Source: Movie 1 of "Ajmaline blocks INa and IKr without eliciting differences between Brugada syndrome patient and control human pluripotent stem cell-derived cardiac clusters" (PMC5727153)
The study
The authors make induced pluripotent stem cells from Brugada syndrome patients without pathogenic SCN5A mutations and from controls, differentiate them into cardiac clusters, and test the drug ajmaline by electrode array and patch clamp.

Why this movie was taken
The caption describes one cluster of patient line iBR1-P5M-L9, day 41 of differentiation, in a round-bottom 96-well plate. The frames instead show, in a single colour view, a long, pale, glistening structure with red branching lines and a thin, dark, winding thread on or near its surface. No well or cluster is visible. The paper describes nothing like this, so specimen, species, treatment and any stain are unknown. There are no labels, clock or scale bar; frame interval and magnification are unknown.

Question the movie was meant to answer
Unknown for this footage. For the captioned movie, probably: what does a differentiated cluster look like, and does it move? Describe only what is visible.

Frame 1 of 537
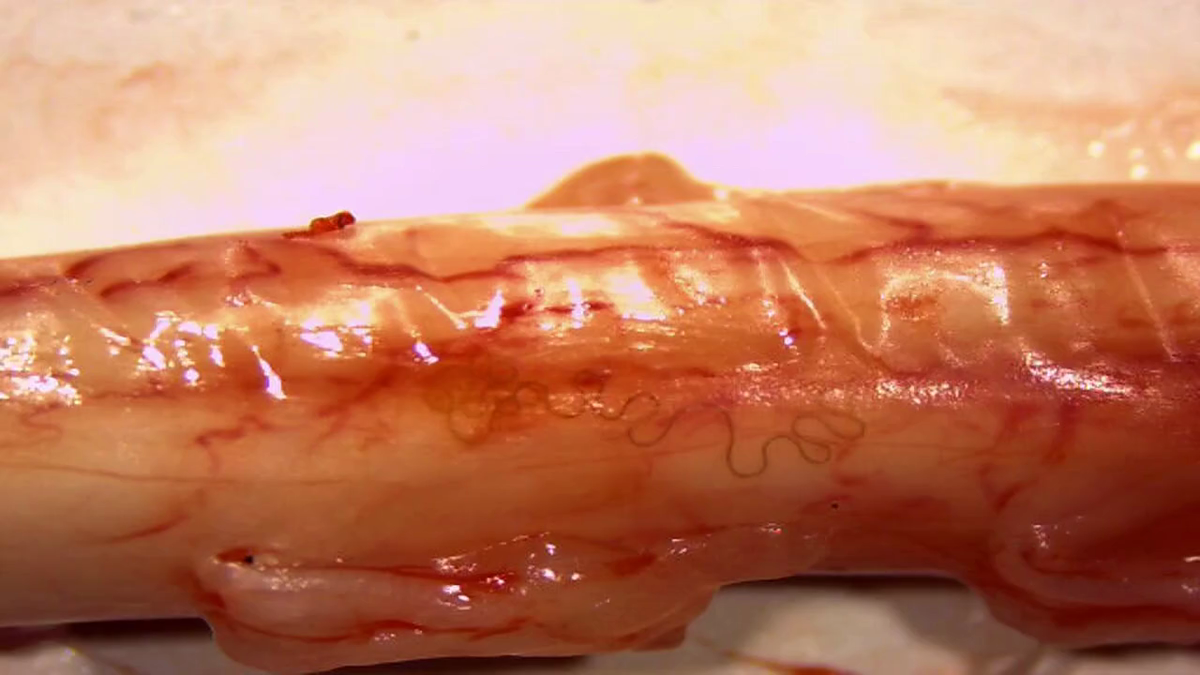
The subject appears to be a dissected, vascularised animal organ or cord, not a cardiac cluster. Its wet, pale body carries winding, branching red lines, most likely blood-filled vessels that would supply the tissue in life, beneath or within a thin, moist covering membrane. Fine pale strands cross one face obliquely and soft, vascular lobes protrude along the sides. Rootlets and ganglia on a spinal cord would fit that layout, but so might connective tissue on a gut tube or large vessel, so I leave the organ unnamed.

The most unusual part is the slender dark thread, thrown into loops of nearly even width. It does not branch or taper into the vessel network, which makes it unlikely to be a vessel. A roundworm lying on or just under the membrane is my leading guess; a hair or fibre remains possible. One end fades into a yellow-brown, tangled patch, perhaps more coils seen through tissue, or local staining or old blood.

A nematode bends by contracting longitudinal muscle against a pressurised body cavity, so self-generated changes in these loops would support a living worm. This single frame shows neither movement nor blood flow, and no treatment is evident. Whether the thread moves is probably the informative test, though the experiment's purpose is unknown.

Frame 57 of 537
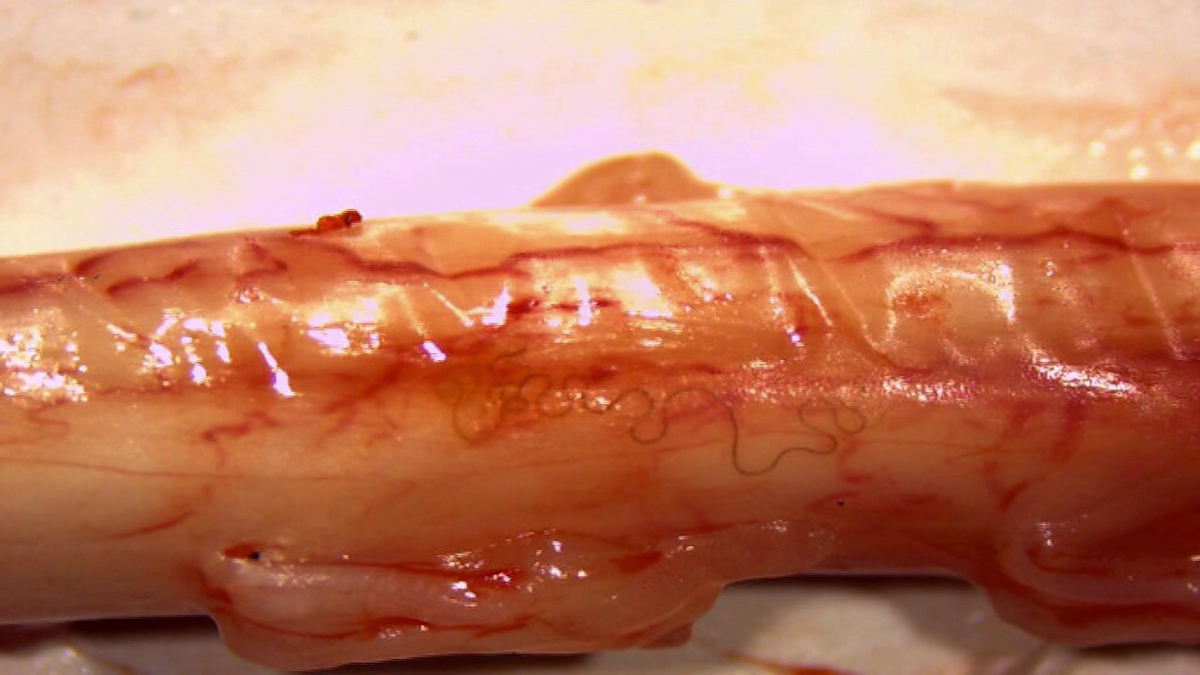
The thread bends on its own, which strongly supports a living roundworm over a hair or fibre. Its outer loops, farthest from the yellow-brown patch, have been redrawn: the stacked bends there have opened into a long, shallow sweep ending in a small curl, while the middle coils have tightened and rounded. Neighbouring vessels and oblique strands keep their shape and only shift slightly together, so neither specimen drift nor contraction of the host tissue explains the change. In nematodes generally, longitudinal muscle shortens one side of the body against the pressurised cavity; probably the same happens here, with bends forming at several points along the body.

The small curl runs back into glare and a paler stretch just shows beyond it, so the worm's true end is not identified. Beside the patch, a narrow hairpin of body now reaches across the dark seam onto the strand-bearing face. The worm therefore does not keep to a single groove or vessel, although a thin membrane may still confine it. More coils within the patch favour worm body there over staining alone. Species and host organ remain unknown, and speed cannot be judged without a frame interval.

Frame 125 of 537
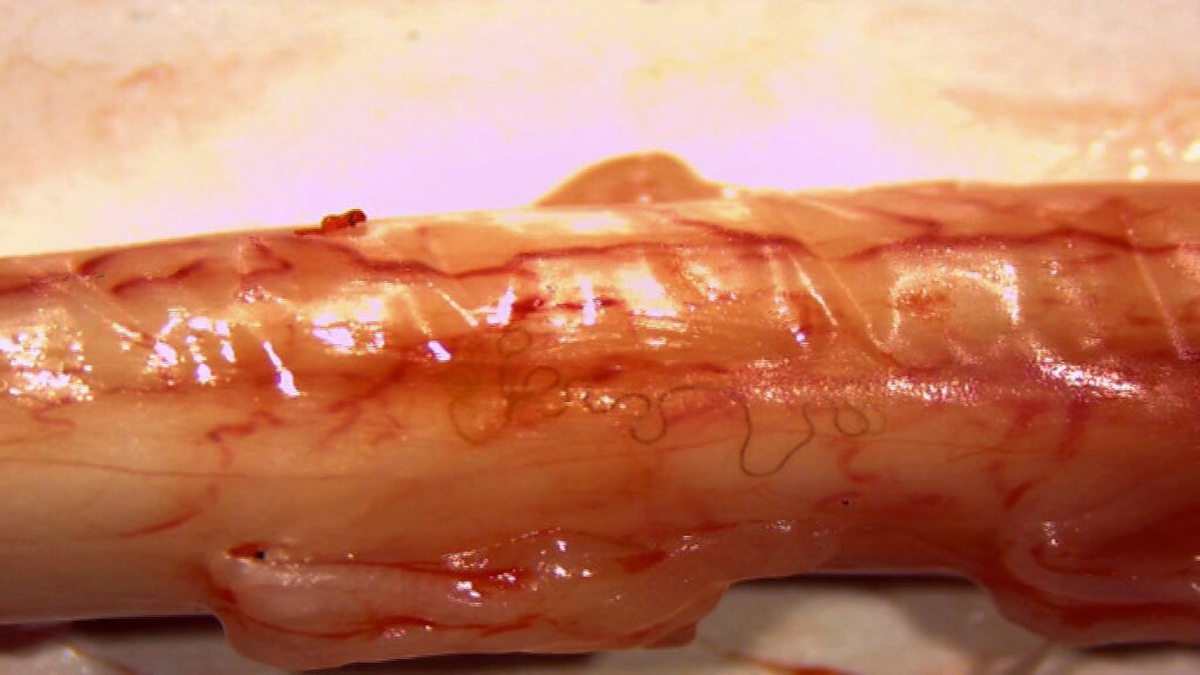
The worm keeps reshaping itself at both ends of its visible length, while its middle bends stay almost where they were. At the outer end, the shallow sweep has been drawn up into a deeper, narrower U that runs into a steeper bend, and the small curl has edged outward. A paler bend has become visible beyond that curl, so the body continues past it; the paler stretch may be thinner body or simply deeper. At the other end, the narrow hairpin lying across the seam has opened into a round loop on a straight stalk, on the face that carries the oblique strands. The outer bends change mainly in the first half of the interval, whereas the stalked loop rounds up mainly in the second half.

Separate body regions are thus bending at different times, with no clear wave passing along the whole body. Probably the membrane or tissue grips the middle, though the worm could also slide along its own track, which a featureless body would hide. The loop opens freely over the seam and its vessels, so the space it occupies is wider than the worm and is not a close-fitting vein. Host vessels and strands keep their layout, so the host tissue appears passive.

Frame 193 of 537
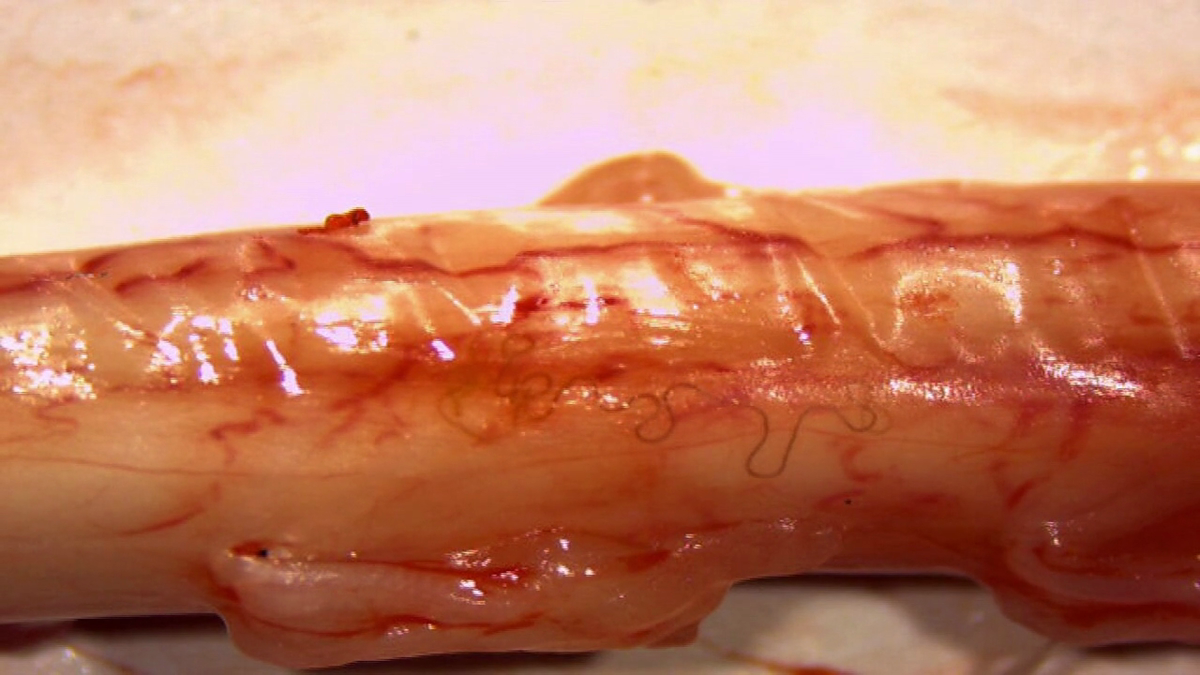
The worm is still actively bending, and its middle now takes part along with both ends. In the outer region, the deep U has pinched in at its neck while keeping a rounded base. Beyond it, the steep bend has spread into a flatter shoulder, and the dark curl has opened into a shallow hook, with the paler bend still showing just beyond. In the middle, an open C has closed almost into a ring. Beside the yellow-brown patch, the stalked loop has been drawn closer to the coils and is less distinct, while the broad U within the patch has tilted, one limb straightening and the other curling over. These changes build up gradually, without a sudden thrash.

Some bends sharpen while others relax, as expected if longitudinal muscle is shortening on different sides at different points along the body. The mobile middle weakens my earlier idea that it is gripped there; probably the membrane or tissue confines the worm more loosely along its length. Neither net travel nor a clear wave along the body is evident, and the host vessels and strands keep their layout.

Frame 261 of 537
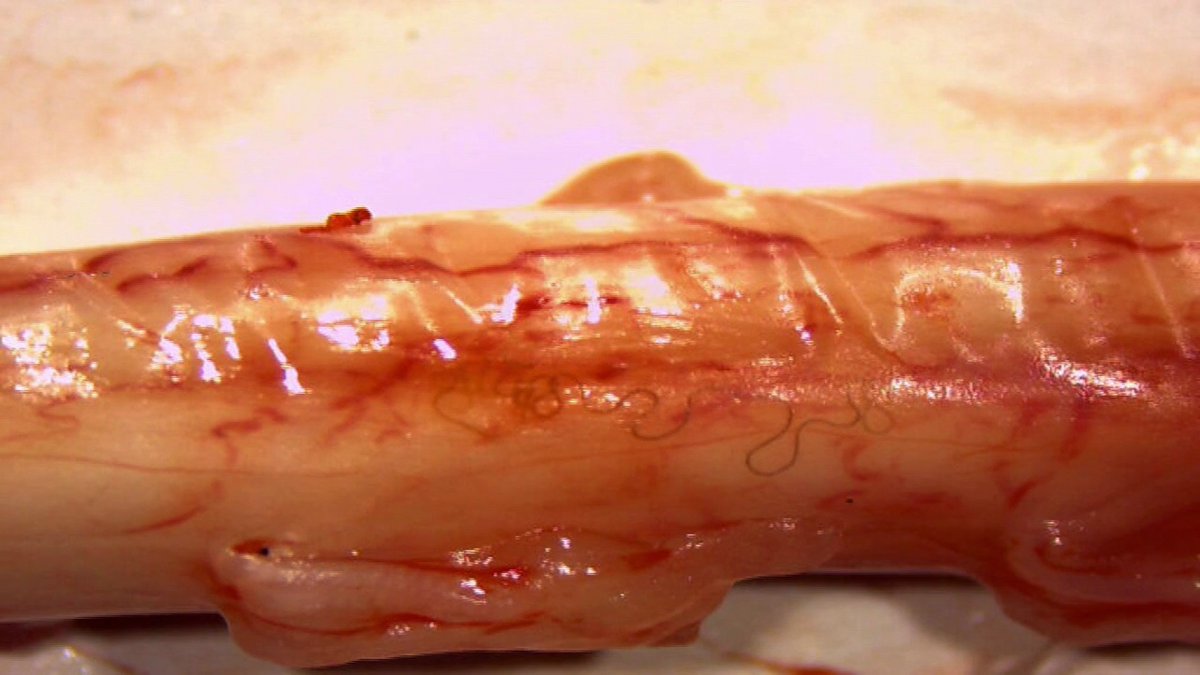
The worm goes on bending, and its middle and outer bends have exchanged tight curves for loose ones. The near-closed ring in the middle holds at first, then unrolls in the second half of the interval: its arch broadens and stretches outward, leaving an open, cup-shaped bend. Meanwhile the neighbouring U has pinched further at its neck as the limb nearer the middle leaned outward. The dark hook beyond it persists as a flatter shoulder; the small ring now beside it is the paler stretch of body, which has rounded up into a loop. The stalked loop beside the yellow-brown patch has been drawn back over the seam, leaving compact coils there.

The ring's reversal shows that the bends are not a fixed track the worm merely slides along. Probably muscle on one side relaxes while the opposite side shortens, with the tissue or membrane limiting how far each loop can swing. Opening of the middle may have pushed slack into the U, but a featureless body hides sliding. The worm still makes no clear net advance, and the host vessels and strands stay put.

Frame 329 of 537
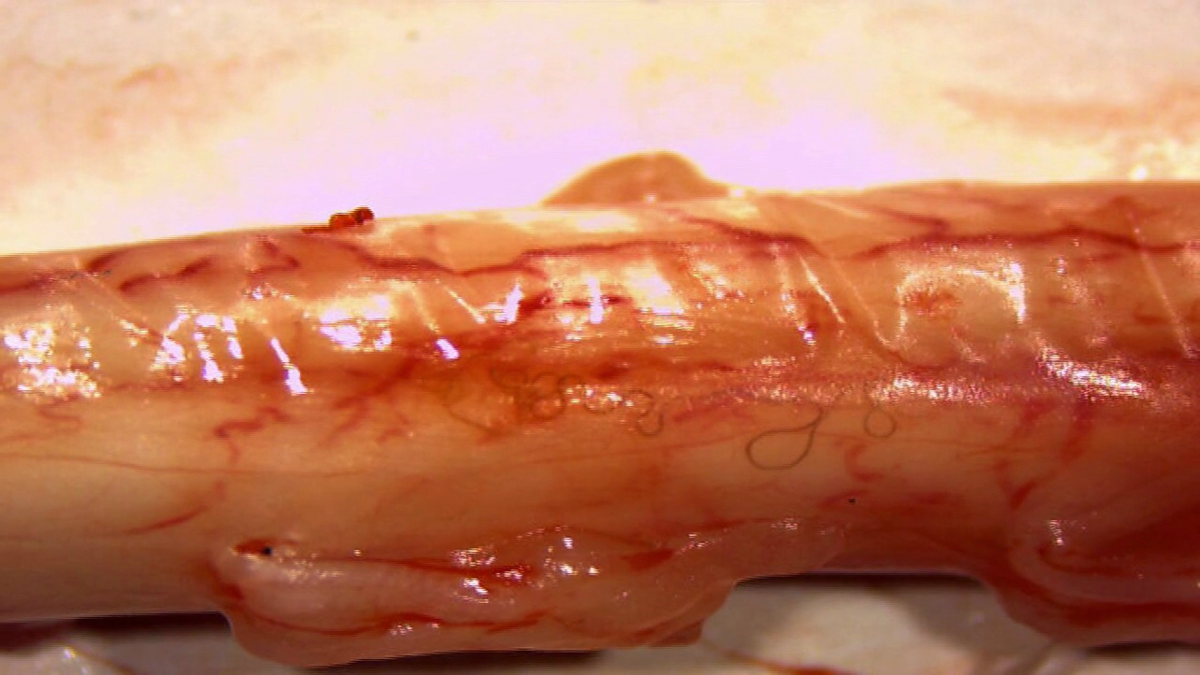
The worm keeps redistributing its bends: its middle winds up again while the large outer loop broadens and closes. The open cup in the middle narrows into a tight hook late in the interval, drawn toward the coils, and the stretch leading away from it straightens, though glare hides part of it. Meanwhile the pinched U becomes a rounder teardrop, with its limbs meeting or crossing at the neck, and the dark hook beyond it is pulled straight into the glare. The pale ring stays in place but looks darker than before. Within the yellow-brown patch, the broad bend opens into one nearly straight limb, while the compact coils beside it change little.

If the limbs do cross, the worm has room to overlap itself, so it probably lies in a loose space or under a slack membrane rather than in a tight tunnel. The outer loop has lengthened by about a fifth, and darker body now fills the ring, so some length is probably sliding outward, away from the patch. Taking up the hook could have supplied part of it, and a change in depth could darken the ring. The host tissue remains passive.

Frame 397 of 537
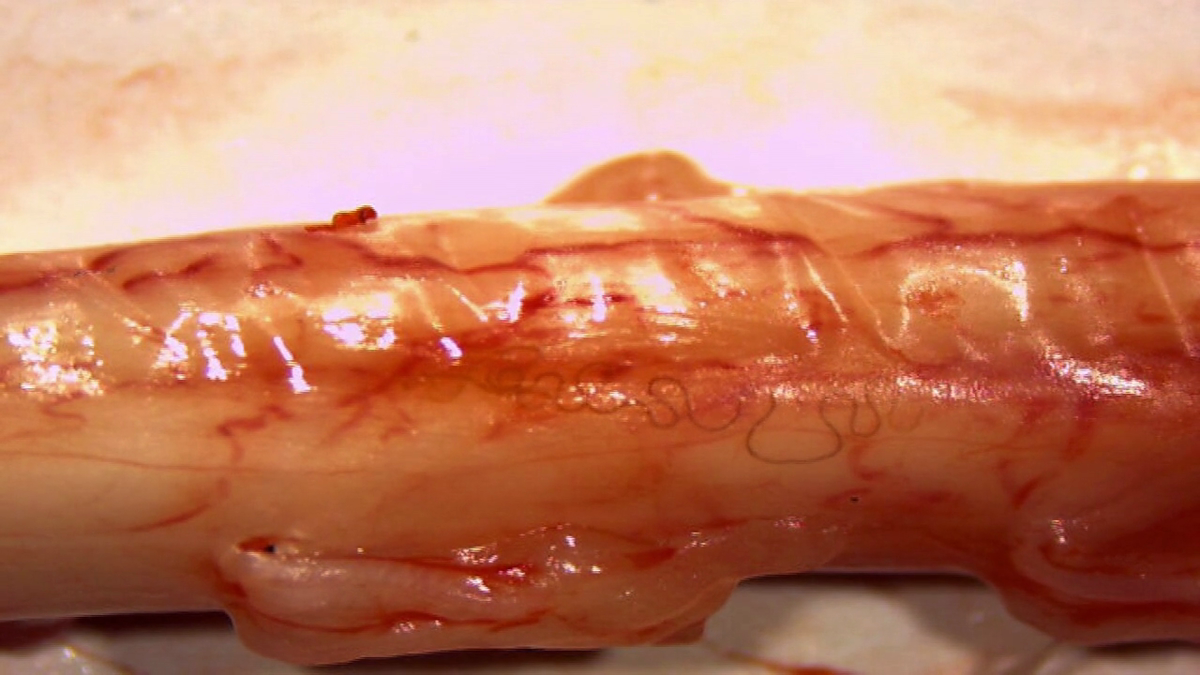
The worm is now bending most actively through its middle and inside the yellow-brown patch, and it is probably feeding body length outward. The long limb left in the patch straightens, lifts away from the dark spot it had reached and is drawn in among the coils, so the broad patch bend seen since the start is gone. The tight middle hook first pinches further, then in the later part of the interval opens into an S, and the nearly straight stretch beyond it sags into a new U. The teardrop's limbs separate and its neck opens into a broad, flat-bottomed loop. Farther out, the ring becomes a narrow U that now looks nearly as dark as the main body, with a new pale bend beyond it.

More worm is now folded between the coils and the large loop, yet that loop has not clearly shortened, and more body shows beyond it. Loss of the patch bend over the same frames favours body sliding out of the patch over local bending alone. Depth or glare could still account for part of the apparent gain. The teardrop's easy unfolding fits a loose space under the membrane. The host's vessels and strands remain passive.

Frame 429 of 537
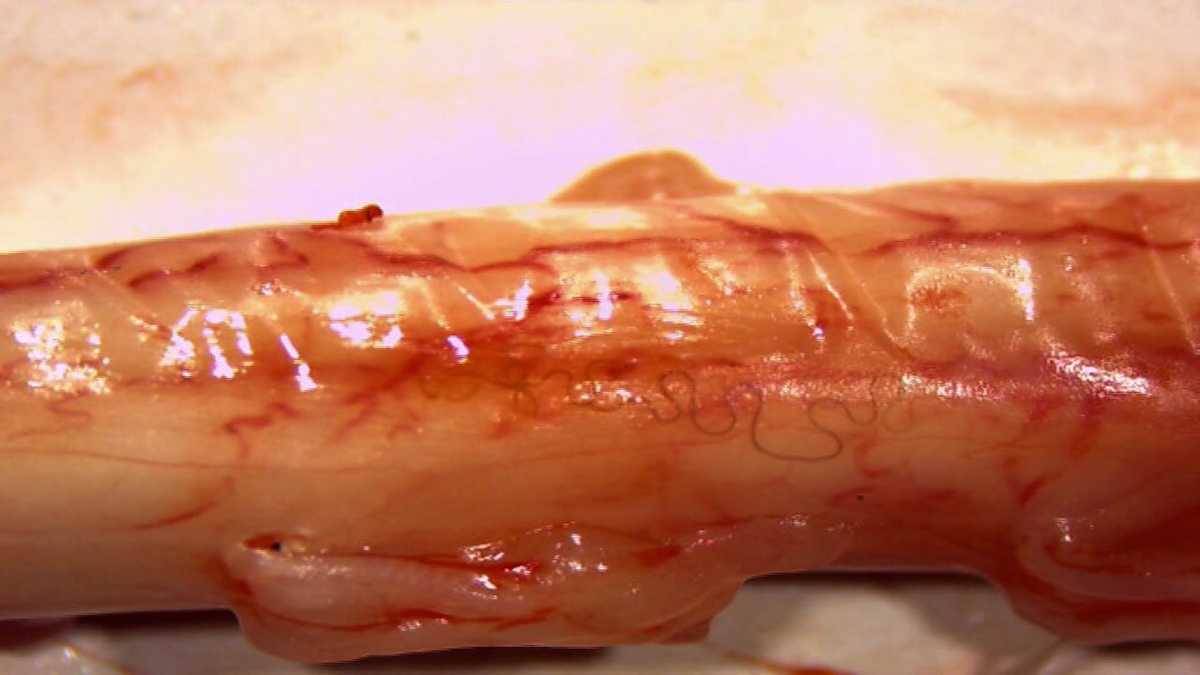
The worm is still bending along most of its visible length, but its outer end now begins to draw back toward the middle. The middle S deepens into a taller arch beside a rounder U. The worm then turns more sharply into the large loop, whose base tilts and whose far limb folds back toward the middle, changing the flat-bottomed loop into a slanted hook. Beyond it, the dark narrow U opens and becomes shallower, and the pale bend moves about three body widths toward the middle.

By the yellow-brown patch, a loop rotates into a narrow, upright position just below a small coil that was already there. Deeper in the patch, new bends become visible, including a short hook that might be a body end. New curves in the patch, as the outer bends withdraw, suggest that the outward feeding has stopped and that some body is now sliding back, though bends relaxing and tightening locally could give the same picture. Several strands overlap here, so I cannot tell whether a second worm is involved. The host vessels and strands shift only slightly together.

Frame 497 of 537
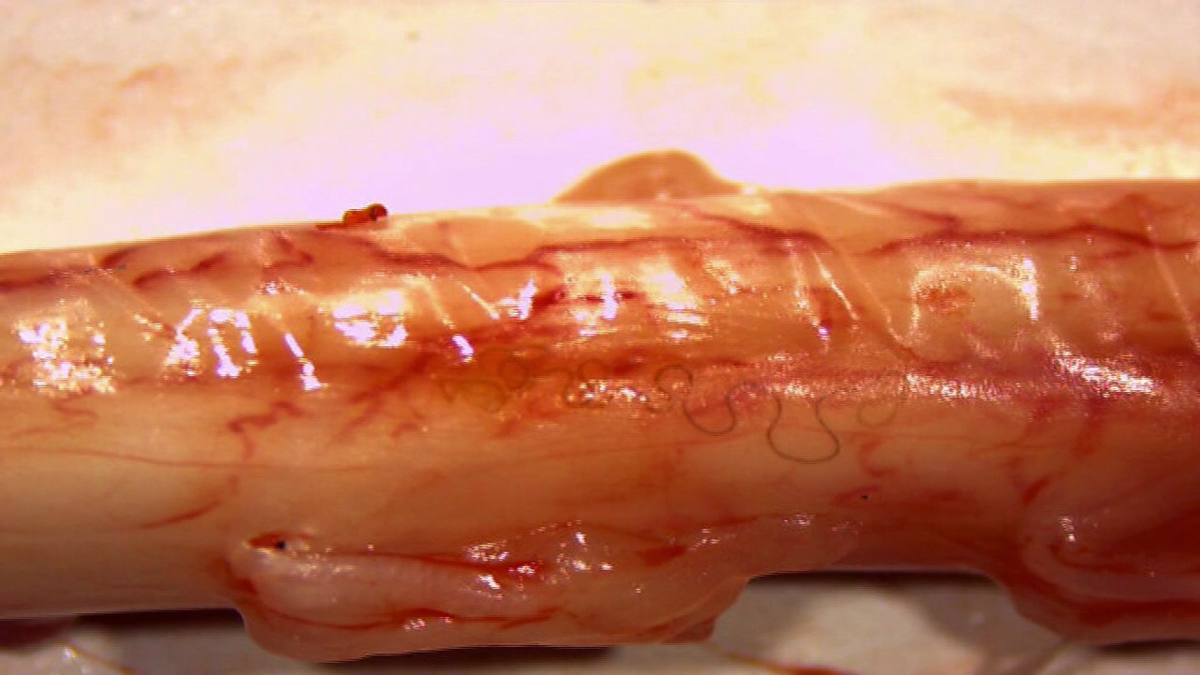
The worm is still bending along its whole visible length, and its outer end keeps withdrawing toward the middle. The dark shallow bend beyond the slanted hook flattens until it is lost, and the pale loop moves in by about seven body widths to take its place. The slanted hook itself unfolds gradually into a simpler, deep U. In the middle, the arch rounds into a nearly closed loop while its neighbouring U opens.

By the yellow-brown patch, the upright loop swings toward the patch, narrows and merges into a curved stretch that runs deeper into it. The small coil beside it, already present, then stands out as a distinct ring and largely holds its shape. This is now good evidence that the patch contains active worm, probably under stained or overlying tissue. The short hook within the patch may be a body end, but I cannot confirm it.

Tightening and loosening again occur side by side, fitting local muscle contraction that redistributes bends within a confined, yielding space. The steady shift of the pale loop also suggests that the outer body is sliding back, partly undoing its earlier outward feeding. The host's vessels and strands stay passive.

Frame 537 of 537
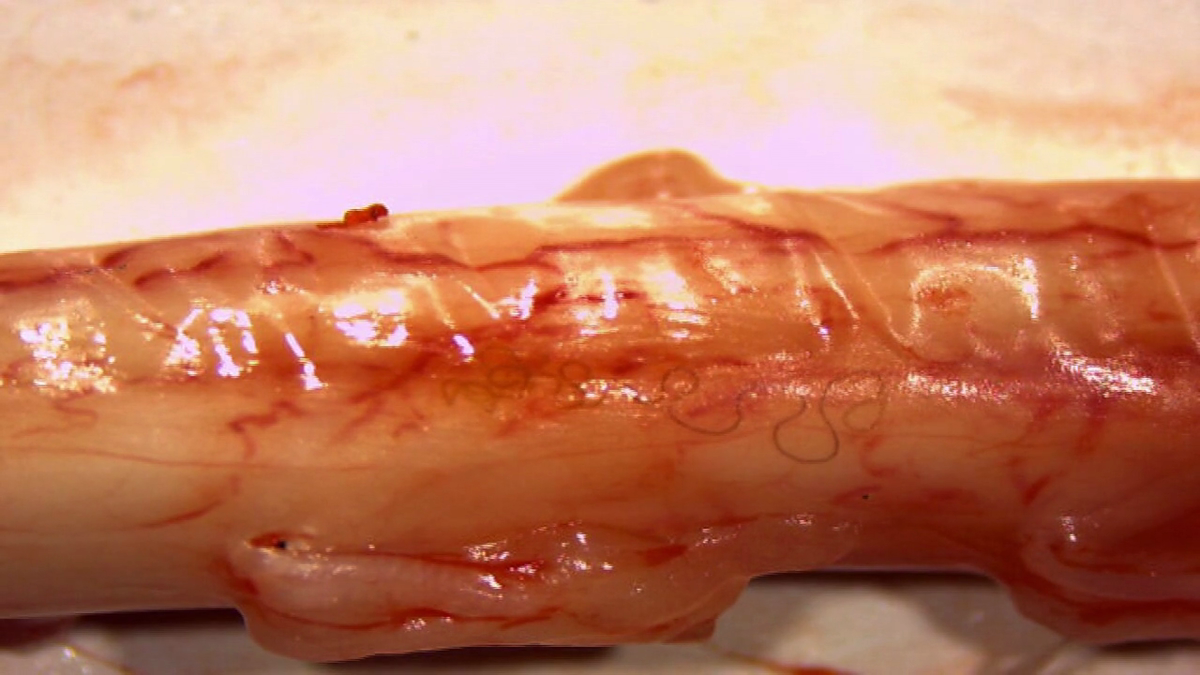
The worm writhes to the end of the movie, now winding its middle tightly while the bend beside it relaxes. The nearly closed middle arch curls in stages into a small ring whose limbs meet or cross at the neck, and the adjoining U spreads into a wide, shallow bowl, mostly in the first half of the interval. The deep U farther along becomes a rounder teardrop as its neck narrows. The pale outer loop moves in by about three more body widths and becomes more angular. It is now joined to the teardrop by a single arch that can be followed through the glare.

A ring with touching or overlapping limbs again fits a loose space or slack membrane rather than a tight tunnel. The teardrop resembles one the worm formed and undid earlier, so its bends are reversible, as expected of opposing muscle contractions. Over the whole movie the worm first seems to pass body outward from the patch and then draw it back, so it shifts along its own length without clear net travel, while the host tissue stays passive. This supports a living, probably nematode, parasite; its species, depth and host organ remain unidentified.

